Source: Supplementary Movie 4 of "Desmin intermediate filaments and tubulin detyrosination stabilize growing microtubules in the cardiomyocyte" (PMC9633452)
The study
The authors isolate ventricular heart muscle cells from adult rats and ask whether desmin intermediate filaments, which wrap around the sarcomere Z-disks, and tubulin tyrosination affect how microtubules grow and shrink.

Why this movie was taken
It is the desmin knock-down condition (label "Des KD"); a separate movie shows the control. The cell received an adenovirus carrying shRNA against desmin, and another carrying EB3-GFP, which marks the plus-ends of growing microtubules. EB3-GFP also gives a fainter, non-specific signal at the protein-rich Z-disk regions, used as a position reference. Microtubules in these cells run mostly lengthwise, perpendicular to the Z-disks. There is one panel and one fluorescence channel, shown in a blue colour scale (brighter means more signal). Airyscan confocal imaging, 1 frame per second for 4 min; the printed clock runs from 00:00 to 03:59 (min:s). Scale bar 2 µm.

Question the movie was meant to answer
When desmin is depleted, where do microtubules start growing, pause, shrink or resume growth relative to the Z-disks, and what paths do they follow?

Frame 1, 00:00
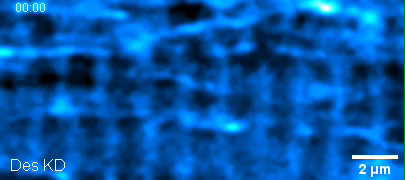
The frame shows part of an adult rat ventricular myocyte, where myofibrils are built from sarcomeres joined end to end at Z-disks. Desmin normally encircles the Z-disks and links neighbouring myofibrils. Microtubules run mostly lengthwise through this lattice, each switching among growth, pause, shrinkage and rescue. EB3 recognises the recently added tubulin at a growing plus-end and comes off when growth stops, so a moving EB3-GFP comet reports polymerisation, and its loss reports pause or catastrophe. Other work holds that detyrosinated microtubules attach to sarcomeres through desmin and there resist contraction (PMC9039000). Knocking desmin down tests whether Z-disks still set where growth, pause and shrinkage change over and whether tracks stay straight.

The Z-disk lattice is still legible: faint transverse EB3-GFP bands repeat about every 1.7 µm, close to a sarcomere length, so sarcomere order here has not collapsed. Microtubules are present as lengthwise streaks, and one crosses several sarcomeres obliquely. Compact bright spots, including one at the end of a streak close to a Z-disk band, are candidate growing tips, while the dimmer lengths probably reflect EB3 along the shaft. The dark gaps are probably mitochondria or myofibril interior that excludes EB3. One frame cannot give growth direction, or separate comets from static accumulations.

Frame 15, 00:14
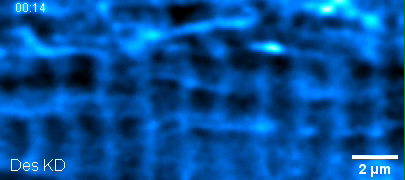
Several plus-ends are now clearly polymerising, and they respond differently near Z-disks. The upper central comet advances about 1.2 µm, slowly at first, then roughly twice as fast as it brightens and passes the level of a Z-disk. A stronger EB3-GFP comet with faster growth fits a larger cap of recently added tubulin. It follows a faint filament already lying ahead, so it is probably growing alongside an existing microtubule. The lower comet covers about 1.4 µm (near 0.1 µm/s) but dims as it reaches the next Z-disk; it may be about to pause or is leaving focus, and no shrinkage is visible.

Near the left edge, a newly visible tip runs obliquely, then bends onto a lengthwise track, so paths here are not all straight. Below it, a diffuse spot moves the opposite way, suggesting mixed microtubule polarity. The brightest signal at the upper right stays in place, so it is probably a static accumulation.

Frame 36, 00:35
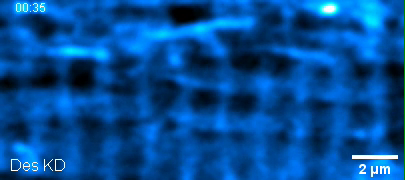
Plus-ends that were polymerising now split between sustained growth and loss of growth. The lower plus-end loses its EB3-GFP comet within a few seconds at the Z-disk it had just reached. The streak behind it then fades too, which fits pause or catastrophe followed by shrinkage; departure from focus is possible, because no retracting end can be followed.

The upper central comet dims from about 00:21 and spreads into a long, weak streak ending near the next Z-disk level. Its compact cap of recently added tubulin has probably shrunk, yet growth continued past one Z-disk first.

The left tip runs lengthwise at roughly 0.13 µm/s, then its leading signal holds near a Z-disk from about 00:32, a candidate pause. Behind that front, a brighter EB3 focus separates around 00:26 and moves back the way the tip came at about 0.08 µm/s. A shrinking end would not carry a comet, so this is more likely an antiparallel microtubule growing on the same track.

Along the oblique track, another comet advances about 2 µm until 00:28. An angled filament then becomes visible there, probably a microtubule diverging from the bundle, although its growth direction is unresolved.

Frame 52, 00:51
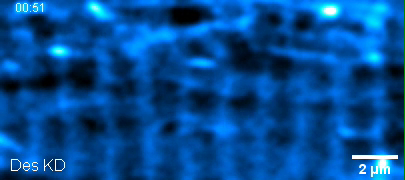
Z-disks are not acting as absolute barriers here: one plus-end slows while crossing a Z-disk and then keeps growing. Near the middle, a dim EB3-GFP spot elongated across the fibre condenses into a comet and turns onto a lengthwise path. It slows to about 0.05 µm/s around the Z-disk level, then reaches roughly 0.1 µm/s in the next sarcomere. The EB3 signal brightens before and during the crossing, which suggests a tubulin cap rebuilding after a new start or rescue; entry from another focal plane is equally possible.

On the left track, the tip that held near a Z-disk loses its EB3, supporting a pause or catastrophe. Behind it, a compact comet creeps the opposite way, slowing to about 0.03 µm/s near the preceding Z-disk, so this track probably holds antiparallel microtubules.

At the right, EB3 strengthens at a Z-disk beyond the weak streak but barely moves, so growth there is unproven. The oblique bundle dims at its far end, with no trackable retraction.

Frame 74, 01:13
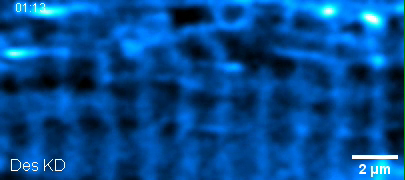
Growing microtubules slow at Z-disks but continue through them, so in this desmin-depleted cell a Z-disk can impede growth without ending it. The compact comet on the left track creeps at about 0.04 µm/s beside one Z-disk, then roughly doubles its speed and passes the next Z-disk by 01:13. It leaves a lengthwise EB3-GFP trail, probably residual binding along the new lattice or a neighbouring microtubule. Its earlier slowdown was therefore not the end of growth. The central comet slows to about 0.05 µm/s at its second Z-disk crossing, then speeds up slightly while dimming.

At the upper left, another plus-end grows in the same direction as the left-track comet, about 2 µm at 0.09 µm/s, and bends from oblique to lengthwise, perhaps guided by myofibrils or existing microtubules.

At the far upper right, diffuse EB3 beside a Z-disk condenses around 01:02 and brightens but barely advances. This could be initiation, rescue, or a tip entering focus. The spot below it stays in place, so growth there remains unproven.

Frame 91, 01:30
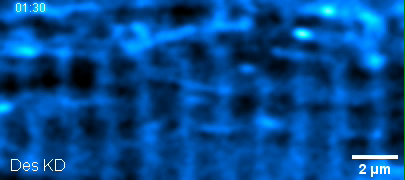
Growth can pause away from the Z-disks as well as at them. The central plus-end advances at about 0.1 µm/s until 01:16, then stalls roughly midway between two Z-disks. Its EB3-GFP comet almost vanishes by 01:22, then brightens at the same spot and creeps forward at about 0.04 µm/s. A pause in which the cap of recent tubulin is lost and rebuilt fits best, since the end neither retracts nor reappears elsewhere; a brief focus shift could look similar.

Lower down, EB3 that condensed on a Z-disk spreads away from it from about 01:13. Its weak front crosses the sarcomere at near 0.09 µm/s and gives a brighter focus at the next Z-disk by 01:29. This fits a microtubule started or rescued at the first Z-disk and faintly labelled until it met the second, though it could have entered focus.

At the upper right, a new EB3 focus builds at a Z-disk from about 01:22 but barely moves, a candidate initiation or rescue. The neighbour that condensed around 01:02 dims in place, so it never showed sustained growth.

The left-track comet leaves the field still growing. On the oblique bundle, a tip seems to join at about 01:24 and follow its path, suggesting that existing microtubules guide growth.

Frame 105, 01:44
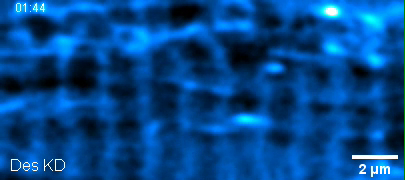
One Z-disk site now appears to launch growth, while two plus-ends already growing cross or leave Z-disks. The upper-right EB3-GFP focus, which had held at a Z-disk, stretches obliquely into the next sarcomere around 01:35. By 01:37 it is compact again about 1 µm ahead, having moved near 0.2 µm/s, and it then slows beside the next Z-disk. This supports initiation or rescue at a Z-disk despite desmin depletion.

The lower comet, which seems to have come from the preceding Z-disk, creeps through this one at about 0.05 µm/s, then roughly doubles its speed after 01:39 while brightening and lengthening. A Z-disk that slows growth and then releases it, with the cap of recent tubulin regrowing, fits this better than a launch here. It runs opposite to the central comet, further evidence of mixed polarity.

The central comet fades almost to nothing as it meets the next Z-disk, where a weak spot keeps its heading, and it brightens again just beyond from about 01:40. Its average advance through the dim stretch stays near 0.08 µm/s, so the same plus-end probably crossed the Z-disk with a small cap or slightly out of focus.

The uppermost focus brightens strongly but barely moves, so sustained growth there remains unproven.

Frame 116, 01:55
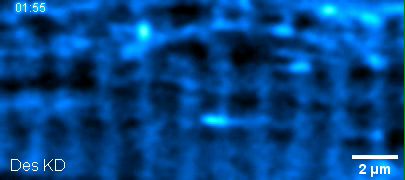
Two oppositely directed plus-ends are now in sustained growth, and Z-disks still slow growth without ending it. The lower comet speeds up to about 0.16 µm/s as it approaches a Z-disk, passes its level around 01:51, then slows to roughly half that speed while staying bright. Its straight EB3-GFP trail shows that it holds a lengthwise path.

The central comet, clear of its last Z-disk, advances at about 0.07 µm/s until 01:49, then speeds up to about 0.12 µm/s and brightens toward the next one, as its cap of recent tubulin rebuilds.

Another plus-end emerges at the far end of the arched bundle by 01:51 and advances at about 0.1 µm/s, supporting guidance by existing microtubules. Facing it, the upper-right focus that had slowed by a Z-disk dims, and by 01:55 EB3 spreads from it back toward the arch. Its own cap has probably shrunk, and the returning signal may be an antiparallel tip setting off along the same path.

At the bundle's other end, EB3 builds at a Z-disk level from 01:50 without moving far: candidate initiation or rescue.

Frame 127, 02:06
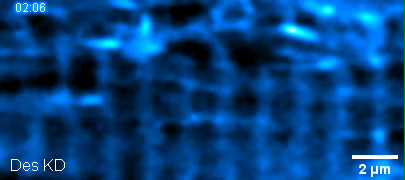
Plus-ends now meet different fates at Z-disks, from loss of growth to steady passage. The lower comet slows to about 0.07 µm/s, then dims from about 02:02 on reaching the next Z-disk, leaving only faint EB3-GFP along its track. It had already grown past at least one Z-disk, so this fits pause or catastrophe there, although no retraction is visible. The oppositely directed comet keeps growing, speeding from about 0.07 to 0.14 µm/s between Z-disks and veering slightly.

At the left, two plus-ends emerge: one mid-sarcomere, reaching the next Z-disk at about 0.1 µm/s; the other slowing as it nears that same Z-disk level.

On the arched bundle, the right-hand comet runs at about 0.12 µm/s into the EB3 returning from the other side. The signal peaks around 02:00–02:03 where they overlap, then its brightest part drifts back against the comet's heading while a weaker front extends onward. Two antiparallel tips passing each other explain this better than one comet stalling, and the brightening there need not mean a larger cap.

At the bundle's other end, EB3 spreads along the Z-disk from 01:59, then bends toward the bundle, possibly a launched plus-end turning lengthwise.

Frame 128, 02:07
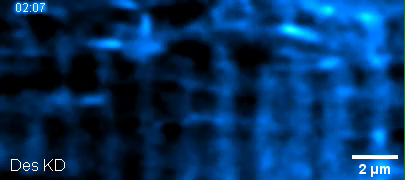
No plus-end shows a new start, pause or catastrophe that can be identified within this one second. At the left, the two growing tips hold their lengthwise paths, with at most about 0.1 µm of advance, compatible with their earlier speeds but too small to measure reliably. The comets on the arched bundle stay nearly in place.

The clearest change is that all EB3-GFP signal at the left, tips, Z-disk bands and background together, drops to about 40% of its level, while the right side keeps its brightness and its bands become broader and more continuous. The Z-disks at the left do not shift measurably along the cell, so this is not sarcomere shortening, and EB3 is unlikely to redistribute across so many sarcomeres in a second. A focus change or tilt of the myocyte is more likely, so brightness changes in comets here should not be read as changes in their tubulin caps.

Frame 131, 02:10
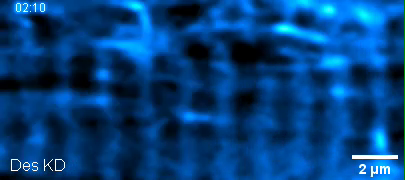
Growth probably restarts or strengthens at Z-disk levels while other plus-ends fade, again suggesting that Z-disks can host a new start or rescue after desmin depletion. On what appears to be the lower comet's faint track, EB3-GFP condenses at the leading end and advances roughly 0.3 µm along the same heading, which favours a brief pause followed by resumed growth over catastrophe. At the right, a diffuse focus on a Z-disk brightens into a comet with a trailing streak and creeps about 0.25 µm the same way. On the arched bundle, the two overlapping tips draw apart at about 0.1 µm/s each, the brighter one moving back toward the arch, as expected of antiparallel microtubules sharing that route.

At the left, both tips lose their compact EB3 near the same Z-disk level, while a stationary spot appears between them: candidate pauses and one candidate start.

All signal there falls further, to about 15% of its former level at 02:08, and returns to about 80% by 02:10, supporting a focus change. This tempers all the brightness-based readings at the left, including the new spot, and probably explains the bent filament beside a Z-disk, which appears too quickly for growth.

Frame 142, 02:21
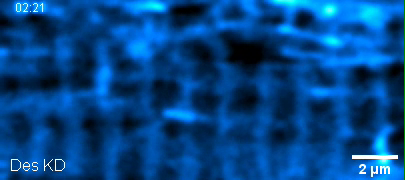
Growth that restarted at Z-disks now carries two microtubules into the next sarcomere, strengthening the case that Z-disks still host growth starts or resumption after desmin depletion. The lower plus-end barely creeps until about 02:16, then extends at roughly 0.09 µm/s to mid-sarcomere, so its earlier dimming was more likely a pause than catastrophe. The right-hand comet leaves its Z-disk on the same heading at about 0.08 µm/s, but its EB3-GFP thins and dims, probably as the cap of recent tubulin shrinks.

Other tips may follow transverse paths. At the left, the stationary spot brightens on its Z-disk until about 02:14–02:16, then lengthens about 0.4 µm along the band, which fits growth beside the Z-disk, though a tilting filament would look similar. At the lower right, a bright focus curves beside its Z-disk without advancing.

On the arched bundle, the outward tip advances about 0.6 µm, while the oppositely directed one stays put from about 02:11 and fades by 02:21: a candidate pause.

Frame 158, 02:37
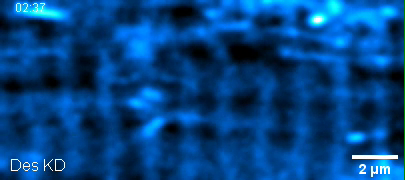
The lower plus-end grows past another Z-disk and then stalls inside the sarcomere, so a Z-disk is not always where growth stops in this desmin-depleted cell. It creeps until about 02:24, then reaches roughly 0.2 µm/s, bending obliquely as it crosses around 02:26. Its tip stops about mid-sarcomere by 02:32. The EB3-GFP stays bright before dimming by 02:37, which suggests the cap of recent tubulin outlasts elongation briefly; no retraction is visible.

Beside it, a second comet with the same heading appears by 02:29 and brightens as it reaches the Z-disk level. A third runs the opposite way, slowing from about 0.16 to 0.06 µm/s near that Z-disk, then tilting toward the lower comet's old track, so antiparallel microtubules probably share this route.

The transverse signal at the left fades without advancing, weakening the growth reading. At the lower right, the curved focus fades and a comet appears by 02:32 nearly 1 µm away, possibly launched from that Z-disk; the link was not seen.

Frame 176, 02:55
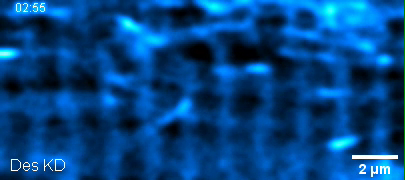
Microtubules now appear to start or resume both at Z-disks and between them. At the arched bundle's left end, EB3-GFP condenses on a Z-disk around 02:40, brightens, then creeps away obliquely at about 0.06 µm/s; by 02:52 a second tip extends the opposite way. Another focus appears at a right-hand Z-disk around 02:43 and advances slowly. Centrally, a diffuse focus appears about midway between two Z-disks from 02:41 and separates into two by 02:48. One part moves onto the nearer Z-disk and holds there; the other, first distinct mid-sarcomere, advances about 0.5 µm the opposite way, probably an antiparallel pair. Entry from another focal plane could mimic any of these starts.

The lower plus-end resumes growth after its mid-sarcomere stall, confirming a pause, then nearly stops at the next Z-disk. Its neighbour slows at a Z-disk, then speeds up to about 0.12 µm/s along an oblique path, while the oppositely directed comet grows obliquely to the next Z-disk. At the lower right, a tip dims and holds before a Z-disk, then brightens and reaches it, probably rebuilding its tubulin cap.

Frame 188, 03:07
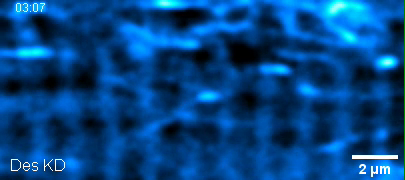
Most plus-ends keep growing past Z-disks, and their paths bend as they go. The oblique comet nearly holds on its Z-disk until 02:59, then grows at about 0.09 µm/s and turns lengthwise in the next sarcomere, perhaps because the Z-disk region briefly obstructs and redirects it. The central comet slows just beyond its Z-disk from 03:01, staying bright before it lengthens again, while its counterpart fades on the Z-disk it had reached. The right-hand tip launched around 02:43 has almost reached the next Z-disk at about 0.07 µm/s, strengthening that start or rescue. Along the upper edge of the field, another comet covers about 1.9 µm, more than one sarcomere length, at about 0.16 µm/s without a visible pause.

At the far upper right, the long-standing bright focus intensifies from about 02:57 and sends out a curved streak, whose tip has condensed into a comet about 1 µm away by 03:03. This is the first sign of growth from that site, unless a passing microtubule entered focus.

At the arched bundle's left end, one tip grows lengthwise at about 0.12 µm/s and leaves the arch. The opposite tip dims after 02:59, and its distal streak is gone by 03:07, which fits catastrophe and shrinkage or focus loss. At the lower right, growth stalls past a Z-disk and EB3-GFP fades, a candidate mid-sarcomere pause or catastrophe.

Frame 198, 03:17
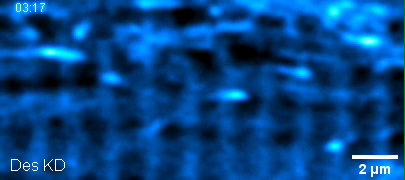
Most plus-ends are still growing, with the clearest slowdown at a Z-disk, and new EB3 foci are building beside other Z-disks. The comet that had turned lengthwise advances at about 0.15 µm/s, slows to roughly 0.05–0.08 µm/s and brightens around 03:10–03:12 as it meets the next Z-disk, then speeds up beyond it. The cap of recent tubulin evidently survives this brief impediment. The central comet covers about 1.1 µm, slightly obliquely, and dims on reaching its next Z-disk. At the upper right, the tip that left the bright focus grows at about 0.1 µm/s along a curved track.

At the left, EB3-GFP builds on a Z-disk from about 03:07 as a growing streak merges with it and extends past it by 03:17; the brightness peak moves back the other way, so two tips probably overlap. Below it, EB3 condenses on a Z-disk from 03:14 without advancing, a candidate start.

At the lower right, the EB3 of the stalled tip withdraws about 0.7 µm toward the Z-disk between 03:07 and 03:13, then rebuilds just past that Z-disk, roughly 0.5 µm behind the stall. Shrinkage back to the Z-disk and rescue there would explain this, although the bare end cannot be seen and fading alone could mimic the withdrawal.

On the arch, one streak fades mid-sarcomere, consistent with catastrophe or focus loss.

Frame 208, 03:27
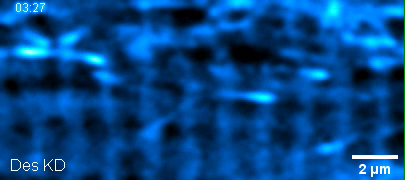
The overlapping EB3-GFP at the left now resolves into two plus-ends growing apart at about 0.09 µm/s each: one continues toward the next Z-disk, while the brighter one, which set off from the Z-disk between them, heads the opposite way. This indicates antiparallel microtubules sharing a route and supports a start or rescue at that Z-disk. Above them, two oblique tips grow toward this track from opposite sides, suggesting that new growth is guided onto existing bundles.

Z-disks again impede growth without ending it. The central comet that dimmed at its Z-disk creeps at about 0.06 µm/s until 03:22, then nearly doubles its speed beyond it. The bright comet below grows at about 0.12 µm/s overall and passes its next Z-disk around 03:24, leaving a straight trail.

The candidate start at the left Z-disk dims after creeping about 0.3 µm. The lower-right tip regrows about 0.45 µm and then stops, dimming, at the same mid-sarcomere place where it stalled before, so something other than the Z-disk may block it there. Neither has yielded sustained growth. Centrally, EB3 builds at a Z-disk from about 03:22, a candidate start or focus entry.

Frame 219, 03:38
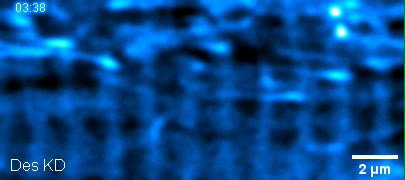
A Z-disk focus has now given rise to sustained growth: the central candidate condenses into a compact comet and moves about 1 µm at 0.09 µm/s, opposite to the bright central comet. It slows near the next Z-disk, strengthening the case for initiation or rescue there. Just above it, another EB3-GFP comet appears mid-sarcomere around 03:29–03:31 and grows the other way at about 0.1 µm/s. It lies on the track where the arch-side streak had faded, about 0.4 µm behind that point, so rescue or resumed growth of the same microtubule is likelier than a new start, though it may have entered focus.

The bright comet slows to about 0.08 µm/s from 03:32 and dims as it reaches its next Z-disk, probably as its cap shrinks. At the left, an oblique tip joins the bundle and turns lengthwise, supporting guidance; its partner fades at the junction. Below them, the weak candidate start finally crosses its Z-disk, advancing about 0.5 µm by 03:33 before it disappears.

At the upper right, two EB3 foci intensify beside a Z-disk. One stays put; the other, distinct from about 03:32, creeps at 0.04 µm/s along the curved track, a candidate start. The lower-right focus fades without advancing.

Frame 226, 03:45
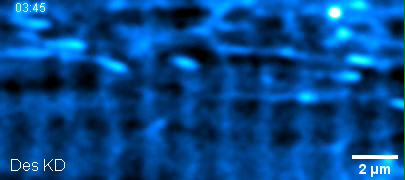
The microtubule launched from the central Z-disk grows on through the next one, so that start or rescue gave sustained growth. Its comet advances at about 0.07 µm/s and brightens strongly as it crosses, which fits its cap of recent tubulin rebuilding while the Z-disk slows elongation. The comet heading the opposite way above it nearly holds at a Z-disk until 03:40, then lengthens past it while dimming. By 03:45 a thin streak links it to a spot that brightened in place mid-sarcomere about 1.5 µm ahead; this is too fast for growth, so a neighbouring filament probably came into focus.

At the right, diffuse EB3-GFP near a Z-disk condenses into a comet growing at about 0.12 µm/s, opposite to the bright comet beneath it, which crosses its own Z-disk at roughly 0.08 µm/s. Their close antiparallel passage again shows mixed polarity. A lower lengthwise comet shortens to a compact spot on reaching its Z-disk, probably as its cap shrinks.

The upper-right candidate start dims with little advance, while its neighbour brightens in place.

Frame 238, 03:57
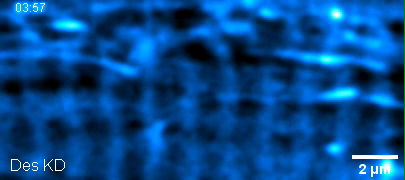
Microtubules here still respond strongly but variably around Z-disks, and the last seconds show resumption, passage and loss of growth side by side. The lower lengthwise comet, compact at its Z-disk at 03:45, resumes at roughly 0.2 µm/s, then slows to about 0.09 µm/s and brightens as it meets the next one; its earlier shortening was a hesitation. Above it, the bright comet stalls just past its Z-disk and loses its EB3-GFP by 03:53: pause or catastrophe, with no retraction seen. The centrally launched comet instead vanishes mid-sarcomere by 03:51, so Z-disks are not the only place growth ends, unless it left focus.

The spot I attributed to a neighbouring filament entering focus does advance, so it marks a growing tip; it stalls near a Z-disk as an oppositely growing comet converges on it, showing antiparallel tips sharing a route.

At the upper left, a comet brightens and grows at 0.12 µm/s. At the lower right, EB3 condenses beside a Z-disk from 03:53 without advancing, a candidate start.

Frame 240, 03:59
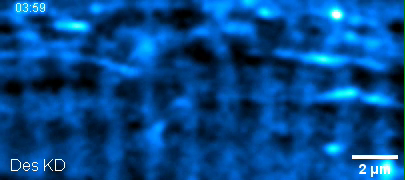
Antiparallel growth continues to the last frame, and little else changes in two seconds. At the right, two facing EB3-GFP comets on the same lengthwise route close most of the gap between them. The outer one advances about 0.2 µm, while the brighter one barely moves but keeps its EB3, so its tip probably still carries a cap of recent tubulin while growing slowly or hesitating. The movie ends before they pass or stop each other. Above them, the long streak's peak shifts about 0.2 µm in the same direction as the outer comet, and the upper-left comet moves on at roughly 0.08 µm/s.

Centrally, EB3 condenses at a Z-disk level from 03:58 without advancing, too late to classify as a start. The lower-right focus also stays put and remains only a candidate.

Overall, Z-disks in this desmin-depleted cell still host starts and slowdowns, but many tips pass them and some stall mid-sarcomere. Whether desmin loss shifts that balance requires the control.

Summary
In this desmin-depleted myocyte, EB3-GFP binds recently added tubulin at growing microtubule plus-ends, so moving comets show polymerisation. The Z-disk lattice stays legible throughout, with no sign that sarcomere order collapses. Plus-ends grow mostly lengthwise, in both directions, at about 0.04–0.1 µm/s averaged over tracked runs, with bursts up to 0.2 µm/s. Many slow or dim at a Z-disk and then continue (00:51–01:13, 01:33–01:44, 03:10–03:12). Others lose EB3 there (about 00:35) or stall mid-sarcomere (01:16–01:24; 02:32, with growth resuming by 02:55). Foci on Z-disks sometimes precede sustained growth: one spreads from a Z-disk at 01:13 and crosses several sarcomeres, one launches at 01:35, and one central focus, building from 03:22, grows through the next Z-disk by 03:45 before its comet vanishes mid-sarcomere by 03:51. Other foci brighten and fade without advancing. Oblique tips often turn onto lengthwise tracks, probably guided by existing microtubules or myofibrils. At 02:07–02:10 the left half loses most of its signal, probably through a focus change, which weakens brightness-based readings there. At 03:59, two facing comets are converging on one route.

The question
The movie answers this partly. Growth starts or resumes mainly at Z-disk levels (01:13, 01:35, 02:10–02:21, 03:08–03:17, 03:22–03:38), with one apparent mid-sarcomere start around 02:48; a comet at 03:29 more likely resumes an earlier track. Pauses occur at Z-disks (02:02–02:10) and between them (01:16–01:24, 02:32–02:55), while many tips only slow and pass. Paths are mostly lengthwise, but several bend or run obliquely (02:26, 02:55–03:07). Shrinkage is not seen directly, because EB3 leaves shrinking ends. The best candidate is at the lower right, where EB3 withdraws about 0.7 µm toward a Z-disk at 03:07–03:13 and growth restarts beside it; elsewhere catastrophe, pause and focus loss look alike (00:35, 03:53). In the scrambled-shRNA control movie, the same tracking finds fewer long runs (10 against 33 longer than 0.6 µm) and slower ones (median about 0.04 against 0.06 µm/s). With one cell each, that may reflect expression or focus, and cannot show what desmin loss changes.

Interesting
First, oppositely directed plus-ends share routes (00:26–00:36, 02:00–02:10, 03:27, 03:59). This suggests antiparallel bundles, which could let a single motor type move cargo both ways. I am confident of mixed polarity, less so of true bundling. Two-colour tubulin and EB3 imaging with super-resolution or electron tomography would test it.

Second, EB3 sometimes brightens while growth slows at a Z-disk (03:10–03:12, 03:45). The cap may persist under mechanical hindrance, or overlapping tips or Z-disk background may add signal; two tips crossing at about 02:00 did brighten in just this way. Confidence is moderate to low. Fast volumetric imaging, with a Z-disk marker for background correction, could separate these.

Third, bright EB3 near the upper right persists or recurs from 00:00 to 03:59 with little net advance. At about 02:57 it intensifies and a comet leaves it, then grows along a curved track through 03:17. It could be an organising site, stalled ends, or an aggregate that a microtubule happened to pass. Confidence that it is a site of microtubule initiation is low to moderate. Staining for γ-tubulin and Golgi, nocodazole washout and photobleaching recovery would distinguish these.

